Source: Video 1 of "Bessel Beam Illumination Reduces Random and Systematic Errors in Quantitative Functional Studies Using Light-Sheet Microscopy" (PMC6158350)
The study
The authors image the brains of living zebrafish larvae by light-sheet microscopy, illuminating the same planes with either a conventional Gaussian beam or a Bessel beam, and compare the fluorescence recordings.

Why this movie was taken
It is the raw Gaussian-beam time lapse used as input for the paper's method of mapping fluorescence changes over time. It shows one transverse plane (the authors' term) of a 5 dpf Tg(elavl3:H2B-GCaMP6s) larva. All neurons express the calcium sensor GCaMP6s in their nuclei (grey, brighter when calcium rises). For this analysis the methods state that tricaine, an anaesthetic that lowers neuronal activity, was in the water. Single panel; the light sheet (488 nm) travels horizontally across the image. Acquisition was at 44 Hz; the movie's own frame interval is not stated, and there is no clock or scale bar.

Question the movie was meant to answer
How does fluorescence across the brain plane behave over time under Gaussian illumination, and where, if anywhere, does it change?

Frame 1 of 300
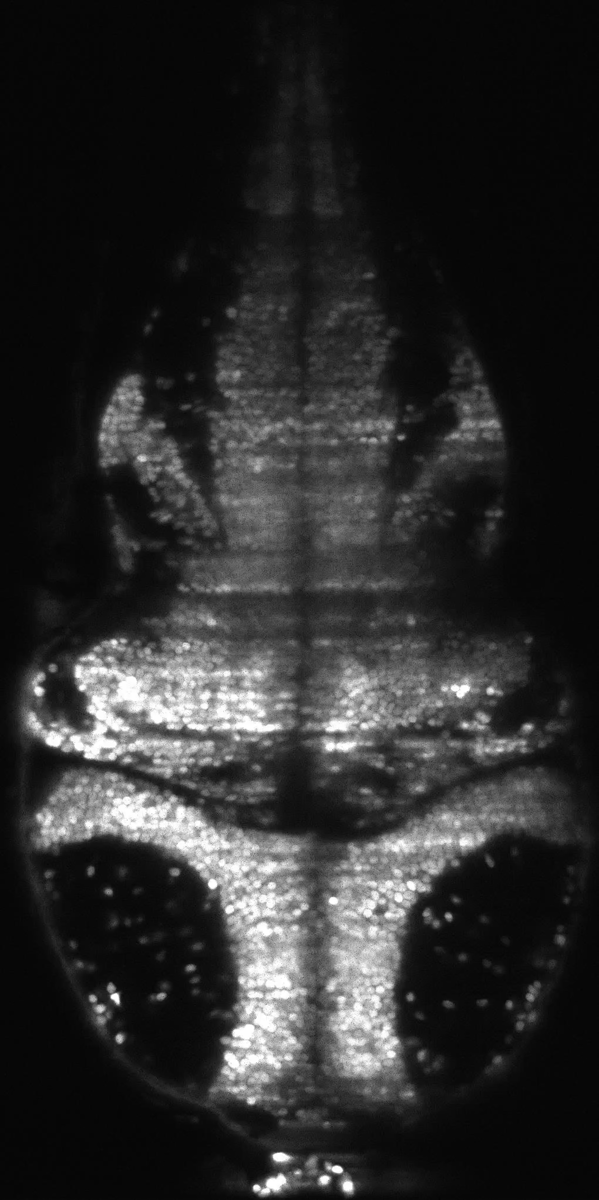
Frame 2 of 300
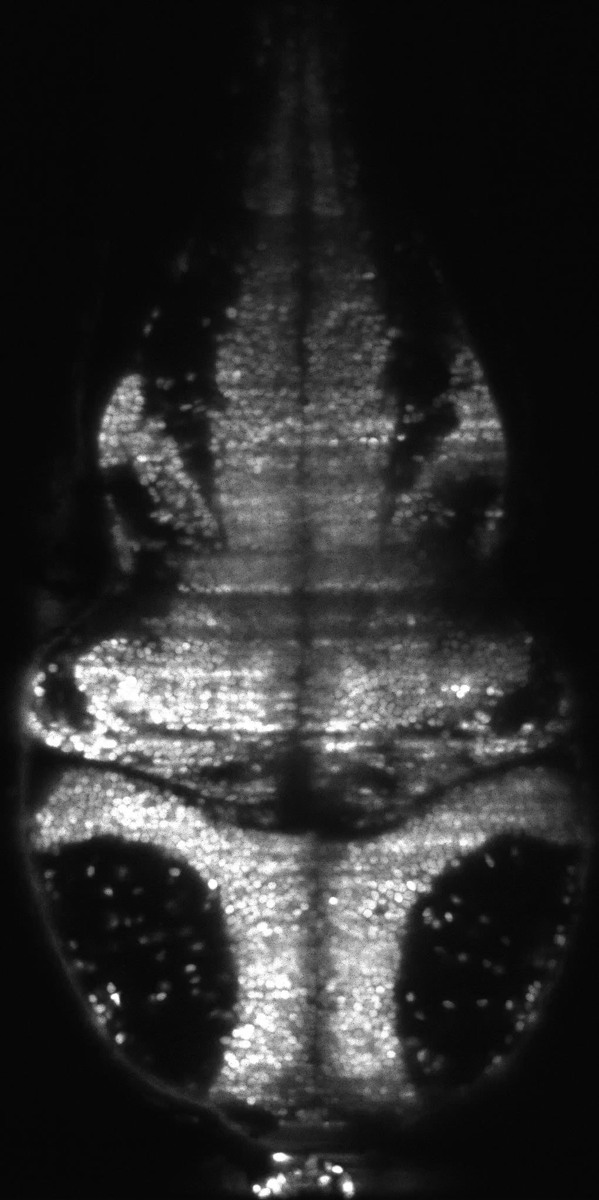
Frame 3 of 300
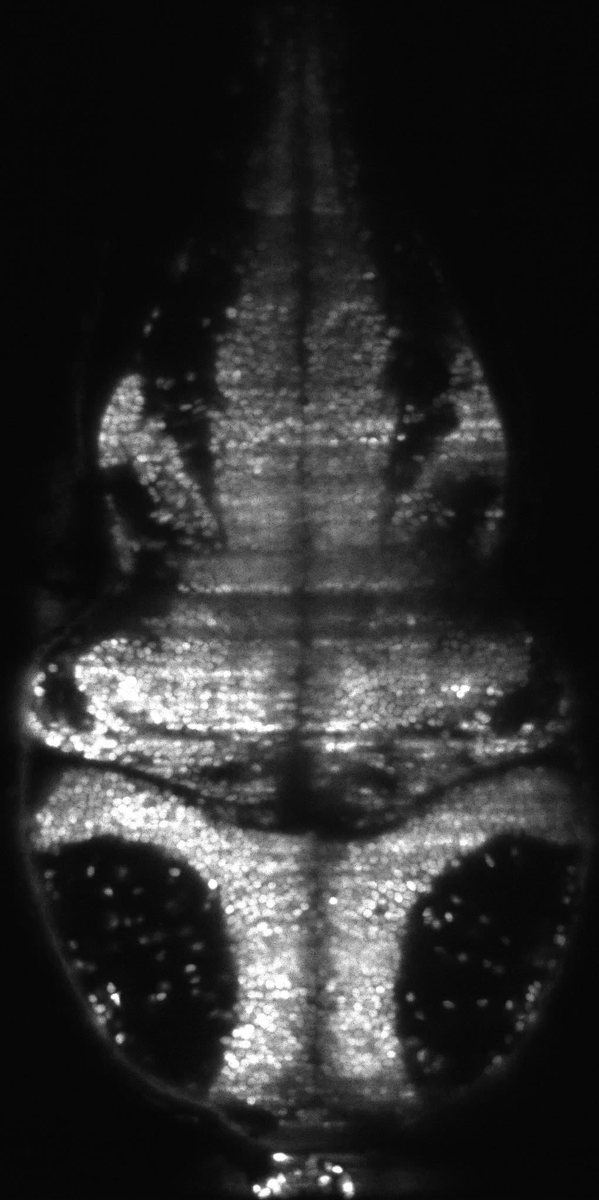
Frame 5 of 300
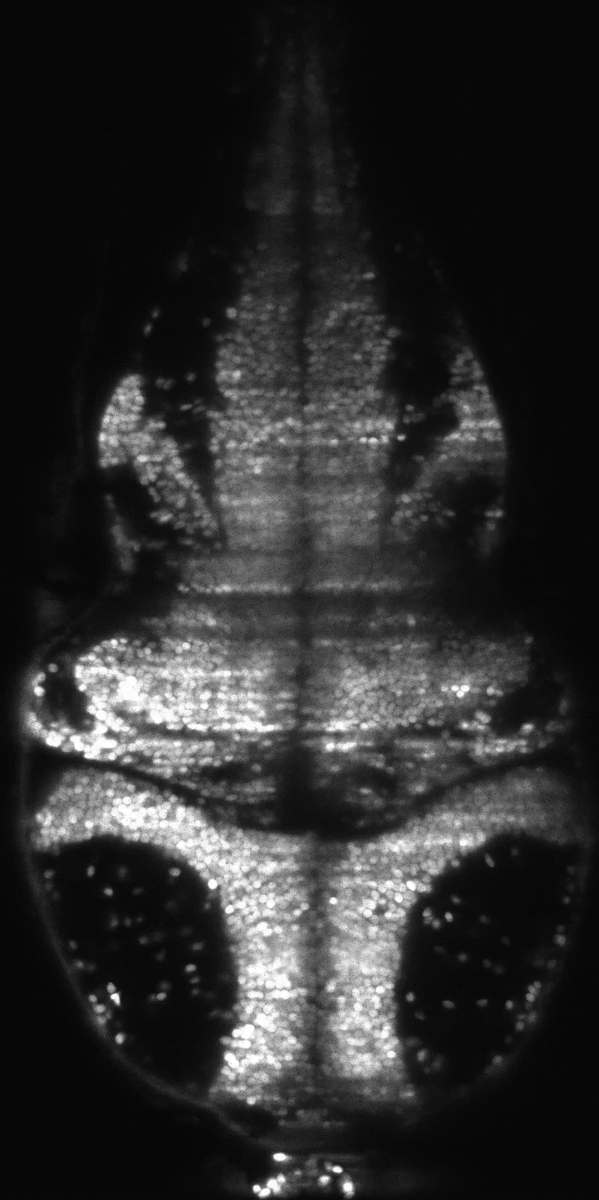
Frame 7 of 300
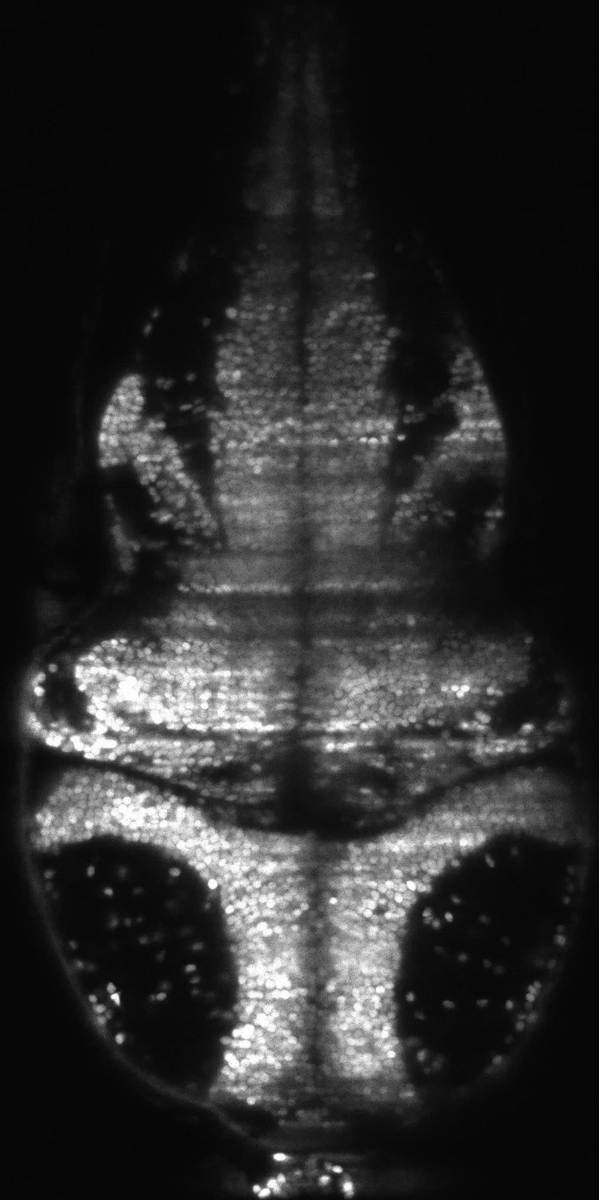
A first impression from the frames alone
Rostral midline cells start very bright and lose about three quarters of their signal: possibly a light-OFF response in pineal neurons. Frames: this group is among the brightest tissue in frame 1. It loses about a third by frame 15 and over 60% by frame 59, then stays near a quarter while its nuclei stay in place and the tectum loses only about a tenth. Established: pineal photoreceptors are depolarised in darkness and hyperpolarise in light, and phototransduction does not need the sodium channels that tricaine blocks. Inference: if these are pineal cells, the 488 nm sheet is itself the stimulus. High dark calcium falling at laser onset would explain the bright start, the plateau, the persistence under anaesthetic and the recovery noted before the companion Bessel recording. Reversible sensor photoswitching is the main rival, and at 1/44 s per frame the fall is faster than published H2B-GCaMP6s decay. Neither the cells' identity nor the frame interval is known.

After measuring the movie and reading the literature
Suspected pineal cells dim when laser starts
In one anaesthetised fish larva, a few bright nuclei at the front midline of the brain lost most of their glow within about two seconds of the start of recording, and were bright and fell again in a second recording, which may mean that the microscope's own light quiets pineal cells but could also be a reversible effect on the sensor.

The cause of this event is untested. There is one larva, no marker, no known dark interval, no power series and no calcium-insensitive label, and the one kinetic test available leans against a purely calcium-based account.

What is seen is clear. A cluster of nuclei at the front midline is among the brightest tissue when recording begins and soon almost vanishes. All 7 measured nuclei fell to 13-30%. In pixels that never saturate, signal falls to 62% by frame 11, 47% by frame 16 and 13% at the end, while nuclei stay in place. Similar-brightness unclipped tectal and cerebellar nuclei lose a median of 11% and 7%. Two counts limit the claim: 4 dim spots in the same image strip lost only 3-6%, and 21 sites elsewhere fell to 0.52-0.71 over a similar time.

The clock can be recovered. In 11 of 11 frames tested, each derived standard-deviation movie steps through its raw movie by exactly five frames. With the stated 44-48 Hz rate, the fall halves in about 0.3 s and nears its plateau in about 2 s. Those movies start at raw frame 41, so most of the event lies outside them.

The companion Bessel recording of the same larva shows the group bright and falling again, 5 of 5 nuclei. Matched pixels rise from 20.6 to 117 between movies, or 27 to 111 in the other order, far beyond the scaling difference in the tectum. Permanent bleaching cannot explain that.

Two explanations survive. Light may inhibit pineal neurons that are active in darkness: elavl3 labels pineal ganglion cells, and achromatic ones are inhibited by visible light. But chromatic ones respond to visible light with a rise and show no fall at two-photon onset in the same paper. Alternatively the sensor switches reversibly to a dark state. A related sensor does so, but the authors state that GCaMPs lack it. The lag-free start at about 3 per second is faster than I recall GCaMP6s permitting; opened papers gave no usable rate. Rates under the two beams are similar overall but mixed by patch. I give light-evoked calcium fall about 50% and photophysics about 33%.

The source-paper passages, Figures 3-5 and the supplement text read do not mention it; Figures 1-2 and the later supplement pages were not opened. The nearest opened paper is PMC13056136. What is new is narrow: a large, fast, reversible fall at the start of light-sheet recording in the measured nuclei of one larva.

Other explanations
1. Reversible photoswitching or dark state of the sensor, stronger in these cells (about 33%). For: immediate start, two-phase decay, recovery, similar time course in 21 other sites; a related cpGFP voltage sensor loses about 67% in under a second under 470 nm and recovers with a time constant of about 1 min. Against: the same paper says GCaMPs do not show fast photoswitching; equally bright unclipped nuclei elsewhere lose a median of 7-11%. Untested here: no calcium-insensitive label.
2. Light-evoked calcium fall plus a photophysical first phase: overlaps the two above and cannot be separated from them with these files.
3. Autofluorescent or non-neuronal bright cells (about 10%): nuclear form fits the label, but there are no spectral data.
4. Irreversible bleaching as main cause (under 3%): against, recovery.
5. Drift, defocus, laser power or display scaling (under 3%): against, checks.
6. Identity rival, independent of mechanism: habenula or another forebrain group rather than pineal (about 20-25%); no marker, so untested.

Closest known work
Nearest opened: PMC13056136 (passages), two-photon GCaMP6s in zebrafish pineal photoreceptor and ganglion cells. Same: light changes calcium in pineal cells, UV lowers it, visible light alone slightly lowers it in PP1+/- PP1 cells; introduction cites visible-light inhibition of achromatic ganglion cells; elavl3 labels ganglion cells. Differs: 405/588 nm stimuli, colour opponency, visible light raises calcium in chromatic cells, no fall at two-photon onset in those cells. What is left as new: only the size and speed of a fall at the start of 488 nm light-sheet recording, with a nuclear sensor under tricaine, in one larva, and its return in a second recording; the pineal link is inferred.
PMC5987426 (opened): fast reversible dimming of a cpGFP voltage sensor; says GCaMPs lack it.
PMC5138832 (opened) and PMC4846379 (opened): sensor kinetics and red-sensor photoswitching; no usable GCaMP6s off-rate in the passages returned.
Abstracts only: PMC4575167 (GCaMP green-to-red photoconversion), PMC4751628 (raphe neurons active in dark, inhibited by light), PMC7881645 (pineal parapinopsin), PMC5670518 (thalamic-habenular light responses).

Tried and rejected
Permanent bleaching (recovery). Drift or defocus. Global dimming or display scaling. Loss set by initial brightness alone (unclipped nuclei). Slow frame interval. Heart-rate clock: spectra too broad. A cerebellar second light response: dropped as a claim; the four cells checked start Bessel at 122-153 after ending Gaussian at 77-110, a 1.4- to 1.8-fold difference only modestly above the tectum's 1.3-fold, so true recovery is unclear. One script failed for memory and was rerun.

